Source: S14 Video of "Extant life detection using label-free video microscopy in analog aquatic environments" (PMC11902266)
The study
The authors take a portable digital holographic microscope to extreme water and ice sites and test whether active motion, shape and optical properties can be used to recognise microbes without labels.

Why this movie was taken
It is the in situ recording for meltwater from Crater Glacier, Mt. St. Helens, sampled about 100 m downstream of where it emerges, at 0.7°C. The water is untreated and unstained, in a sealed chamber about 1 mm deep. Holograms (405 nm laser) are reconstructed computationally; this appears to be an amplitude reconstruction, probably of a plane about 80 µm above the chamber bottom (the paper links the movie to such a figure panel). Grey levels reflect absorption and scattering; there is no fluorescent marker. Single panel. The number at top left (0 to 92) appears to be a frame count, not a time. The paper gives a maximum acquisition rate of 15 frames per second and playback at 15 fps, but no interval for this file. Scale bar 20 µm. Individual particles are not labelled in the first and last frames.

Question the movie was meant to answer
What do the particles in this water look like, how does each move, if at all, and can cells be told from mineral grains?

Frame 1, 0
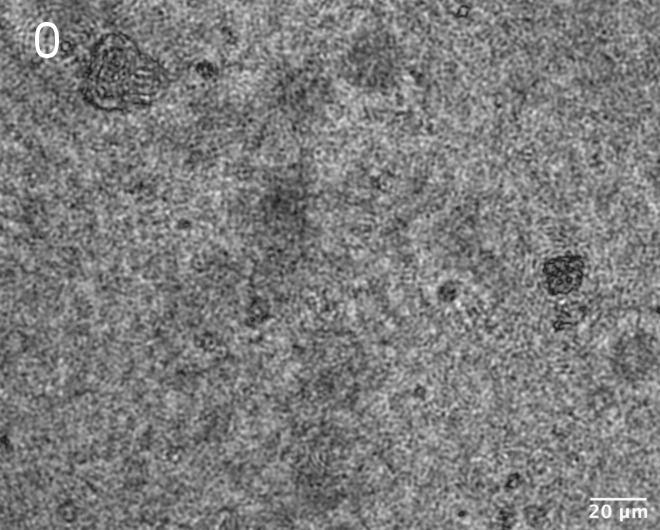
Glacial meltwater is a dilute mix of ground rock and sparse life. In other glacier-fed waters it carries cold-adapted bacteria, flagellated or encysted algae, sometimes protists, and organic flocs that bind cells to grains; at Mt. St. Helens the mineral share is probably volcanic glass and ash. At 0.7°C water is almost twice as viscous as at room temperature, so Brownian jitter is weak and grains should mostly drift or sink together. A cell driving flagella or cilia spends ATP to move independently of its neighbours, and the recording tests for that difference.

At the start, the water holds few particles. The largest, near the frame count, is about 25–30 µm across, with a thin irregular outline, layered interior and pale body: perhaps a translucent mineral flake, a protist or an empty shell. A compact body about 14 µm wide is darker and lumpy inside, fitting a granular cell, a cyst or a mineral-organic aggregate. Pigments absorb at 405 nm, but so do iron-bearing minerals, and edges scatter, so darkness alone cannot decide. Smaller bodies of roughly 3–7 µm could be single cells or grains; the smallest bacteria would be hard to separate from speckle. One frame shows no motion, so nothing here is yet identifiable as alive.

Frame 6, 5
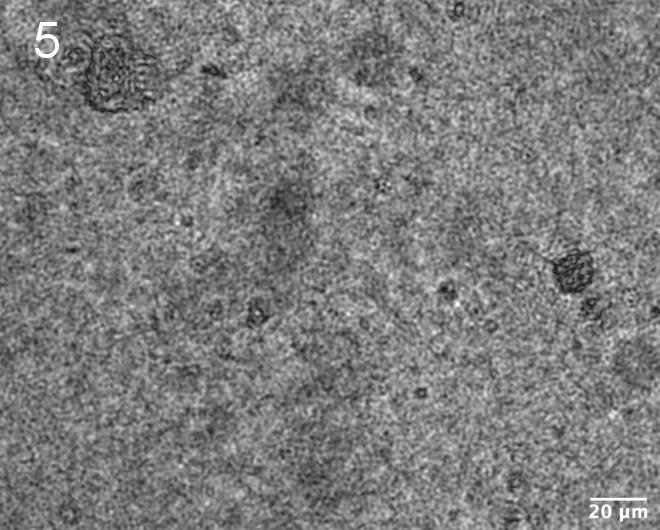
The small companion travels along a smooth curve beneath the dark body, the strongest candidate for active motion so far. It sweeps about 110° clockwise, first toward the body and then past its lower edge. The curve has a radius near 8 µm, and its centre lies in open water roughly 20 µm from the dark body's centre, so the companion is not rolling on that body's surface. A cell swimming in an arc would fit; so would a particle carried round a small eddy, or one end of a turning filament. No flagellum is resolved.

The dark body advances about 3.5 µm away from the large flake while turning. Diffusion would move a body this large, in water this cold, only about 0.1 µm in a third of a second, so drift or propulsion is needed. Several smaller bodies barely shift, which argues against uniform flow; however, the small particle beside the flake moves 2–3 µm the same way, so gentle flow at one depth could carry both. The flake changes its internal texture and outline while nearly staying put, probably through slight tilting or defocus; this does not show life.

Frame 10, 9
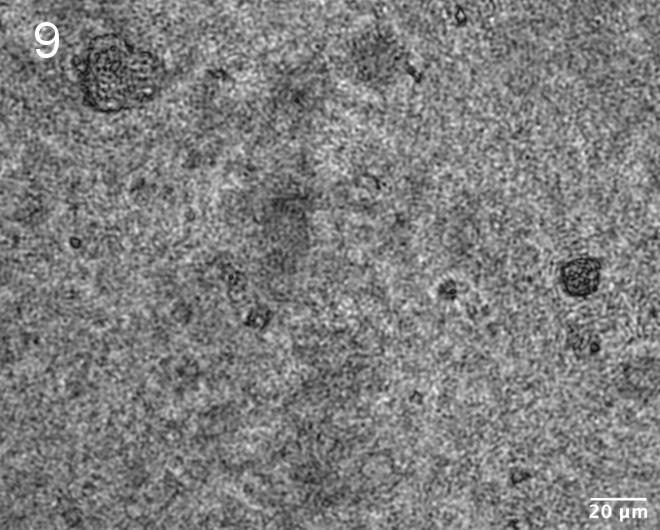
The small companion continues round the same curve, now on the side away from the dark body, and is the best swimmer candidate here. It sweeps another 130° or so, about 20 µm of path, at an unchanged radius near 8 µm. Its gap from the body doubles to about 25 µm because the curve carries it there, so this is neither flight from the body nor a rigid pair tumbling together. Travel this far, this evenly, is well beyond diffusion in such cold water. The fine background also changes strongly between successive counts, so exposures may be missing and a speed worked out at 15 fps would be too high. No flagellum is resolved, though a faint smudge lies on its inner side.

The dark body drifts about 3 µm, while its outline turns from round to squarer. Several other particles shift about 2 µm in similar directions, so passive drift with tumbling explains it at least as well as swimming. A thin line at its edge at clock 5 is not visible afterwards, so it is weak evidence for an appendage.

A small dark particle comes into focus below the flake, then barely moves; whether it swam there is unknown.

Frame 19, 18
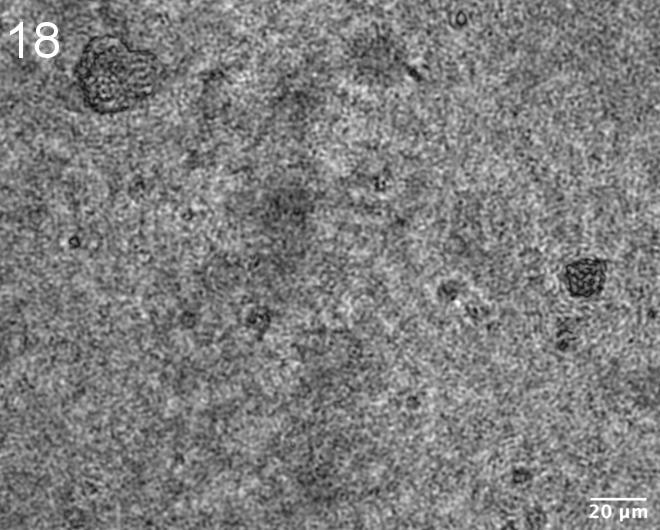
The small companion keeps circling steadily, probably at an unchanged swimming speed. It sweeps about 80° more along the far side of its circle, in steps that shrink from about 2.5 µm to about 1.5 µm per count. The fine background also changes about three times less per count than before, which suggests that the counts are now closer together in time rather than that the cell has slowed. At these shorter intervals, its average speed would be about 20 µm/s if one interval is a fifteenth of a second, and half that if alternate frames were dropped. Diffusion would give a particle this size less than half a micrometre in the interval, while nearby particles shift only about 0–2 µm.

The companion stays 23–25 µm from the dark body while on this stretch. A faint smudge swings round with it, on the inner and slightly leading side, perhaps part of an elongated rotating cell or a diffraction trace; no flagellum is resolved.

The dark body moves only 1–2 µm, fitting passive drift with slight tumbling. The large flake keeps a notch in its outline and stays almost in place, so its identity remains open.

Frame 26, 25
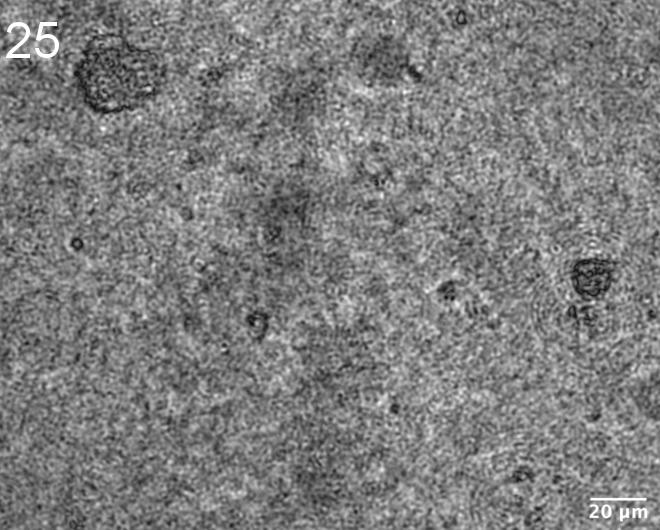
The small companion completes its first full turn, which strongly favours a cell circling under its own power. By clock 23 it has returned to within about 2 µm of where it was at clock 0, and it carries on clockwise over the top of the circle. It covers about 15 µm with no reversal and no clear pause, and its last step is larger just as the background also changes more, so a longer interval explains the spurt. The gap to the dark body shrinks from about 23 to 15 µm because the near side of the circle lies closer; this is not a turn back toward prey or food.

The circle's centre has moved only 1–2 µm while the dark body has drifted about 10 µm, so the companion is probably not tethered to it or driven by it. Near a solid wall, flagellated bacteria such as Escherichia coli swim in clockwise circles (PMC4438609); a cell anchored by a stalk or flagellum could also trace one. A steady eddy could carry a passive particle round, but nothing visible drives it.

The dark body drifts 2–3 µm and becomes more cup-shaped, fitting slow tumbling or a flexible cell. The large flake's notch becomes shallower nearly in place; tilting or real deformation remain possible.

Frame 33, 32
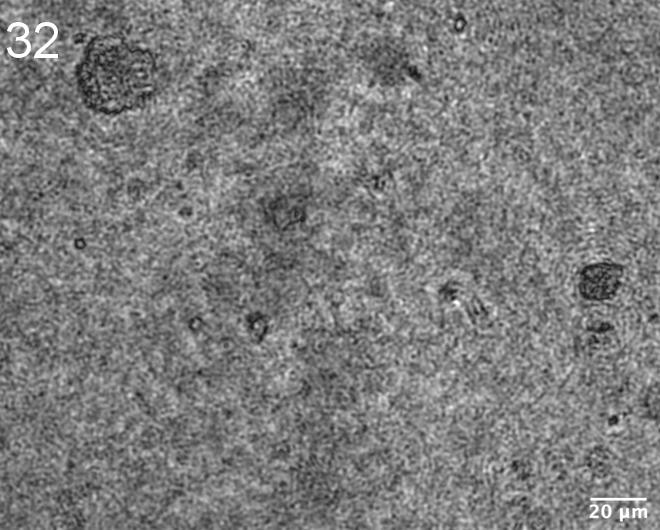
The small companion begins a second lap, passing the side of its circle nearest the dark body without touching it. It sweeps about 105° clockwise at the same radius, so its gap falls to about 12 µm and then widens to 16–17 µm. Contact, feeding or capture is not seen. Repeating the path makes a chance encounter with a swirl less likely and steady circling by a cell more likely. The companion appears as a compact spot, then a short bar, with its smudge now below it on the inner side.

The dark body moves about 3 µm, and a small particle farther below it moves about 6–7 µm in roughly the same direction. Distant particles shift about 1 µm, so those two probably share a weak local drift, while the companion follows its own curve.

In mid-field a second candidate appears: a defocused ring-like particle crosses a fixed dark patch and shifts about 10 µm, mostly in one large step over a longer interval. Diffusion is too weak for this, but a current at its depth remains possible. The flake again becomes rounder without travelling.

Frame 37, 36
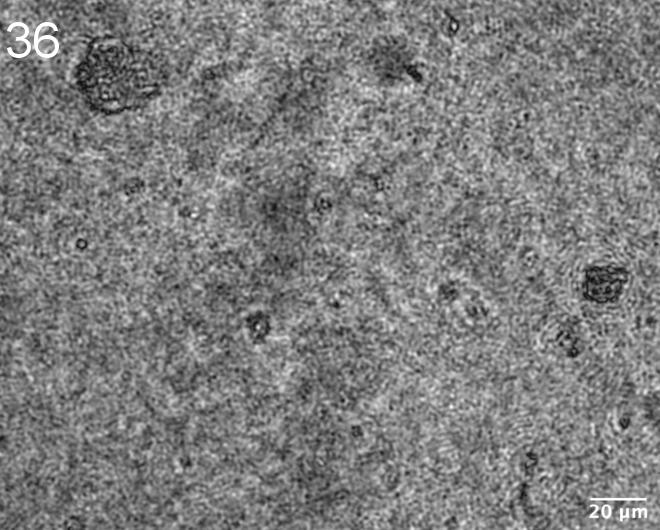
The small companion swings through the far side of its circle a second time, retracing its earlier path. It makes four steps of about 4–5 µm, but the background also changes more per count, so longer intervals rather than a burst of effort probably set the step size. It sweeps about 125° and its gap from the dark body widens to about 26 µm, as it did at clock 9. Meanwhile the dark body drifts about 2 µm and the particle below it about 4 µm, both the opposite way, so one shared current cannot carry all three.

The faint smudge turns with the companion, always on its inner and slightly leading side. This fits one rotating object, perhaps a cell with an attached part, or a cell and its diffraction trace; no flagellum is resolved.

The ring-like mid-field particle moves about 10 µm clear of the dark patch, making it a stronger second swimmer candidate, although flow at its own depth is not excluded. The dark body squares off, consistent with tumbling.

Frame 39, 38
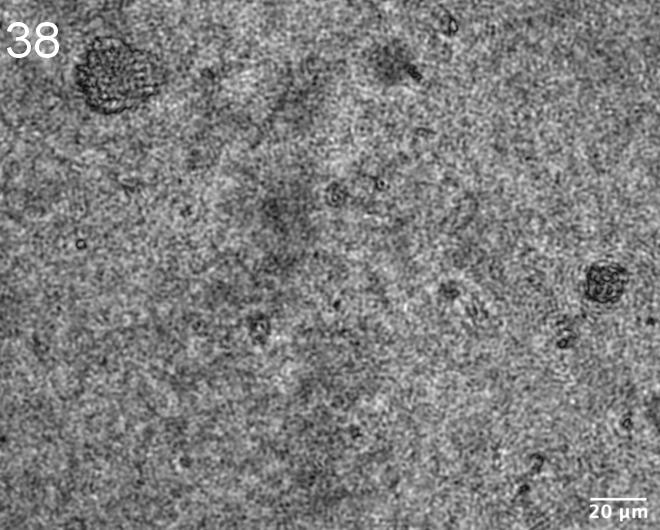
The small companion is still circling and approaches the end of its second lap. It sweeps about 40° more, in steps of about 3.5 and then 2.5 µm as the intervals shorten again, and its gap to the dark body stays near 26 µm because this part of the circle is far from that body. In all it has turned about 700°, nearly two laps, around a centre that shifted by less than 3 µm. Such a closed, repeated path is hard for Brownian motion or drift to produce and is the movie's clearest sign of a living swimmer; an anchored rotating cell or an unseen driver of local flow would also fit.

The mid-field particle covers about 5–6 µm in two similar steps of 2–3 µm, while a small neighbour about 20 µm away shifts only about half a micrometre. Its blurred spot widens into rings, so it is probably also changing depth. A thin current at that depth remains possible, and no flagellum is resolved.

The dark body changes from square to round and shows rounded internal lumps while barely travelling. This fits tumbling, or a cell cluster or aggregate. The large flake does not travel.

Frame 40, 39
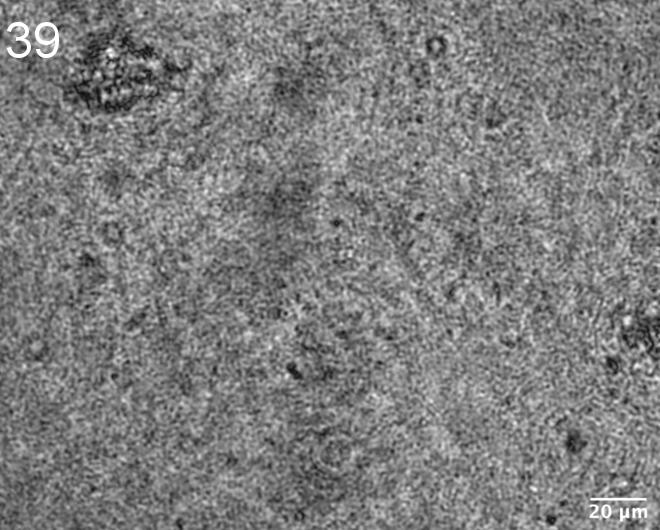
The water's particles are rearranged across the whole field in a single count. This probably marks a break in the record, with skipped time and a changed depth or reconstruction, rather than a burst of swimming: the fixed background pattern changes as well, which moving particles alone would not do. The dark body is displaced about 22 µm toward the nearest edge. At its earlier, steady drift this would take far longer than one ordinary interval, while the large flake stays almost in place. A sudden local flow or jolt remains possible.

Both large bodies lose their crisp outlines and turn coarsely mottled together. This fits a change of focus better than two cells bursting or deforming at once, so it says little about whether either is alive.

Most small particles cannot be matched across the jump, and no clear spot lies on the companion's circle. A dark particle about 16 µm from the dark body sits some 6 µm outside that circle, so it may be a different particle. Neither swimmer candidate's track can be carried forward.

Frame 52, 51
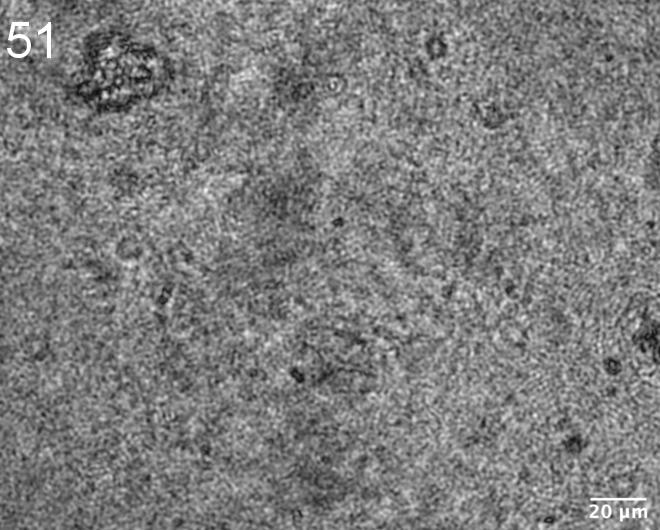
The meltwater is mostly quiet now, and most particles behave like passive grains or non-swimming cells. Over twelve counts, the dark particle beside the dark body, the short rod-like particle near mid-field and their isolated neighbours each shift only about 0.5–1.5 µm, little more than diffusion plus weak drift. The dark particle does not circle; if it is the small companion, it has stopped swimming, but its place off the old circle makes a different, inert particle more likely. This calm supports a break in the record at clock 39 rather than lasting flow.

The clearest mover is an elongated particle below the flake. It travels about 13 µm over the interval along a nearly straight line, fading and darkening while its long axis turns through different angles. A thin flake tumbling in a slow current would do this, much as a glinting mineral plate; a tumbling, swimming rod is possible but not needed, since its path neither curves nor reverses.

The dark body drifts a few micrometres toward the nearest edge. The flake, still mottled, rounds off its pointed side in place, consistent with slow tilting or deformation.

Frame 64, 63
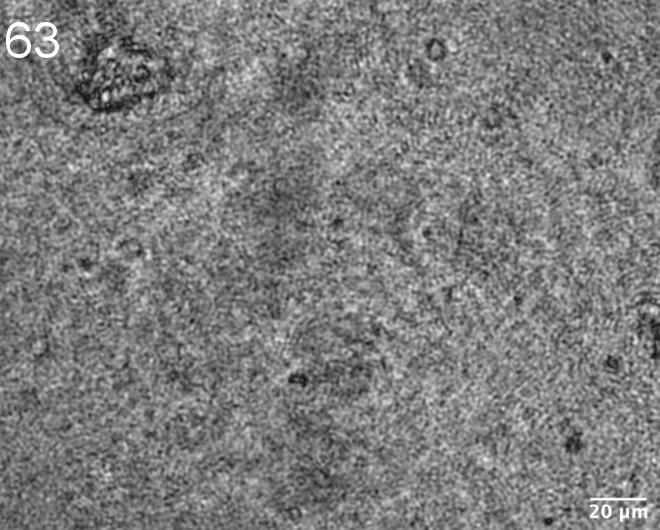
The meltwater stays quiet, and most traceable particles still behave like passive grains or non-swimming cells. The dark particle near the dark body, the ring-like particle and the larger dark grain below shift about 1 µm or less, so if that dark particle is the former companion, it has still not resumed swimming.

One small particle to the left of the dark body moves differently. It holds still for about four counts, then creeps steadily for about 4 µm (roughly 7–8 µm/s at an assumed 15 fps) while a neighbour about 20 µm away stays put. Diffusion gives about half a micrometre, so a slow swimmer is possible. A fainter particle nearby drifts about 2 µm in a similar direction, however, making weak flow at a shared depth at least as likely.

The elongated swimmer candidate below the flake fades by clock 55; leaving focus is likely, and its swimming remains unproven. The rod-like particle changes angle almost in place, fitting passive wobble. The flake becomes more triangular without travelling, consistent with tilting.

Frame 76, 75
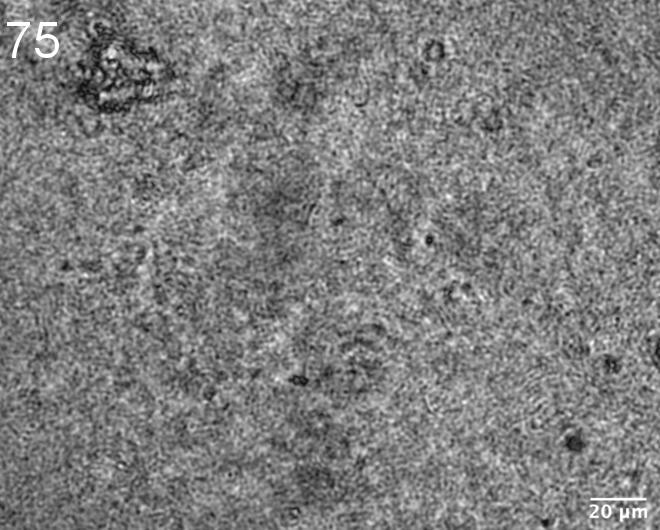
The meltwater stays mostly passive, with no return of the fast movement seen before the break. Over twelve counts (0.8 s at an assumed 15 fps), the ring-like, rod-like and larger dark particles, and the former-companion candidate, shift about 1 µm or less, fitting inert grains or resting cells.

Two small particles left of the dark body creep further: one moves about 2.5 µm and sharpens, while another, about 40 µm away, moves about 3 µm nearly at right angles. At roughly 3–4 µm/s both exceed expected diffusion (about 0.5 µm), but such slow, steady travel would fit currents at different depths as well as weak swimming. Their directions argue against one uniform flow.

The dark body nearly leaves the field; its visible edge recedes about 5 µm, mostly in the first few counts, while its near neighbour stays put. Tumbling, flow at another depth or propulsion could do this. The large flake changes outline in place, so its nature remains open.

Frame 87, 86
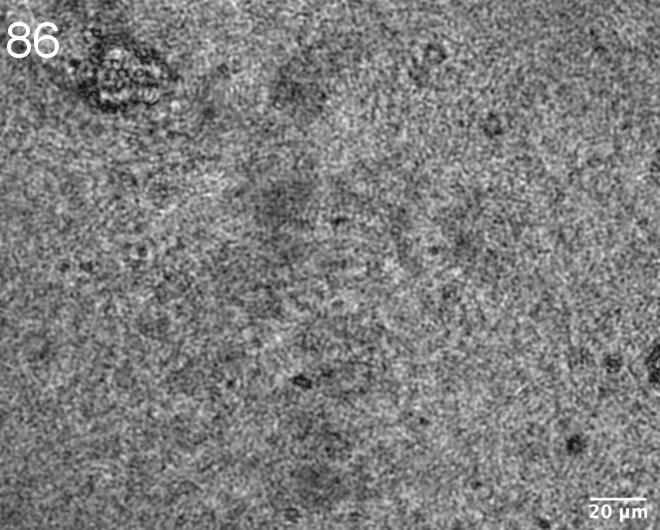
The meltwater remains mostly passive, and no particle moves like the earlier fast candidates. Over eleven counts, the rod-like particle, the former-companion candidate and the larger dark particle below it shift about 2 µm or less, fitting inert grains or non-swimming cells.

The small dark particle near mid-field that sharpened by clock 75 keeps creeping in the same direction, by about 4 µm, and now fades. Its straight, slow path (roughly 4 µm/s if regular intervals are a fifteenth of a second) exceeds diffusion but shows no turn or change of pace beyond what uneven intervals would give. Slow drift or settling explains it well, especially as the dark body shifts roughly 4 µm in a similar direction; slow swimming is possible but not needed. The body also shows about 2 µm more of itself, reversing part of its earlier retreat; tumbling could do this without propulsion.

One small particle appears below mid-field around clock 82, then barely moves, probably after coming into focus. The flake changes outline in place, so tilting or deformation remains unresolved.

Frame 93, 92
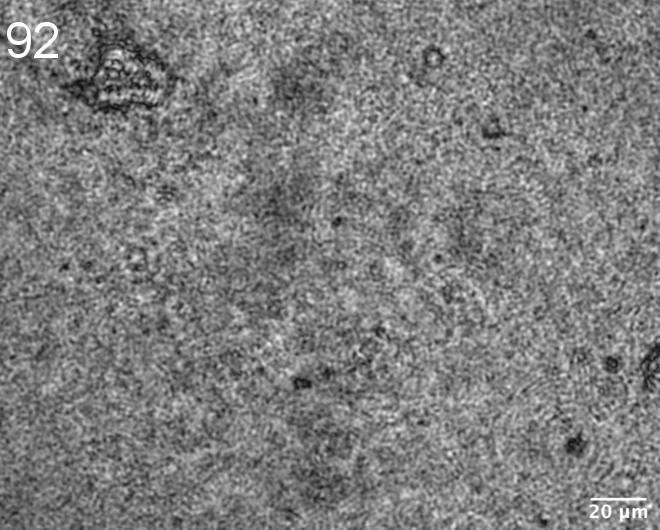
The meltwater ends the record mostly passive, with no return of fast swimming. Over six counts, the rod-like particle, the former-companion candidate and the larger dark grain shift about 1 µm or less, which fits inert grains or non-swimming cells.

A ring-like particle to the right of mid-field becomes a wedge with a dark base around clock 87–90, almost without travelling. Brownian rotation is too slow to do this quickly at that size in cold water. Since a mottled spot below the flake also appears then, a small depth or focus change is likelier than a cell changing shape. The faint speck nearer mid-field is the creeping particle of the earlier intervals, which moves about 3 µm farther along the same line; passive drift remains the simpler reading. The dark body shows about 1–2 µm more of itself, and the flake keeps its pointed side in place.

Overall, the companion's two steady laps before clock 39 remain the best evidence for life. Stillness cannot separate minerals from resting cells.

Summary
Meltwater at 0.7°C suppresses Brownian motion, so passive particles should mostly drift and tumble slowly, while a cell driving flagella or cilia can move independently of its neighbours. The water held sparse particles: a pale body 25–30 µm across, a granular body about 14 µm wide, and many smaller ones.

From clock 0 to 38, the granular body drifted steadily, about 15 µm in all, while turning. A 3–4 µm companion circled clockwise beneath it, making nearly two laps of one circle about 17 µm across; its apparent approaches, retreats and spurts are parts of that lap seen at uneven intervals. A ring-like mid-field particle also moved independently, mainly at 25–38. No flagellum or cilium was resolved.

At 39 many particles were displaced, the fixed background changed and both large bodies lost their sharp outlines, probably skipped time with a changed depth or reconstruction. From 39 to 92 most traceable particles shifted about 1–2 µm or less between notes, with a few slow, straight creepers. The counts appear unevenly spaced in time, so speeds are conditional: the companion averages about 20 µm/s if the regular interval is a fifteenth of a second, and half that if alternate frames were dropped.

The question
The movie answers partly. It shows what the particles look like: a large, irregular flake-like body; a compact, lumpy one; and small dots, rods and rings (clocks 0, 18, 38, 63). Most drift, wobble or stay nearly still. The companion (clocks 0–38) is the best candidate for a living swimmer, because it repeats a closed path at a steady pace while its neighbours drift or stay put. In sea-ice brine below 0°C, swimmers reached about 50 µm/s and were told from drifting particles in the same way (PMC4728210), so its speed is plausible. The mid-field particle (25–38) is a weaker candidate. A driven eddy, depth changes and mistaken linking are not fully excluded.

Cells cannot be separated confidently from mineral grains by appearance here. Darkness and texture change with focus and orientation, and the still particles at 51–92 could be minerals or resting cells.

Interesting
1. The companion circles a point that shifts by less than 3 µm while the granular body drifts about 15 µm past, so the pairing is probably coincidental rather than feeding or attraction. A cell circling near a surface, as Escherichia coli does beside solid walls (PMC4438609), or one rotating on an anchor would fit. Its faint inner smudge turns with it, which may favour an elongated rotating object or may be diffraction. Confidence is moderate that it is alive, low for the mechanism. Its depth through one lap, from the raw holograms, would show whether a wall is close; a killed sample would test for flow.

2. The large flake changes outline almost in place, from side-notched (18) to rounder (38) to pointed (92). It could be a deforming protist, a flexible floc or a tilting mineral. I favour tilting or defocus, especially after 39; confidence is low. Refocusing through depth at each time, then membrane and DNA staining, would separate these.

3. The granular body shows rounded internal lumps, clearest at 38, while drifting at a nearly constant pace and turning. It may be a cell cluster, a cyst or a cell-mineral aggregate; its steady drift needs no propulsion. Confidence in its identity is low. Chlorophyll autofluorescence, DNA staining and Raman spectroscopy would identify its contents; fixing the sample would show whether its travel needs living cells.

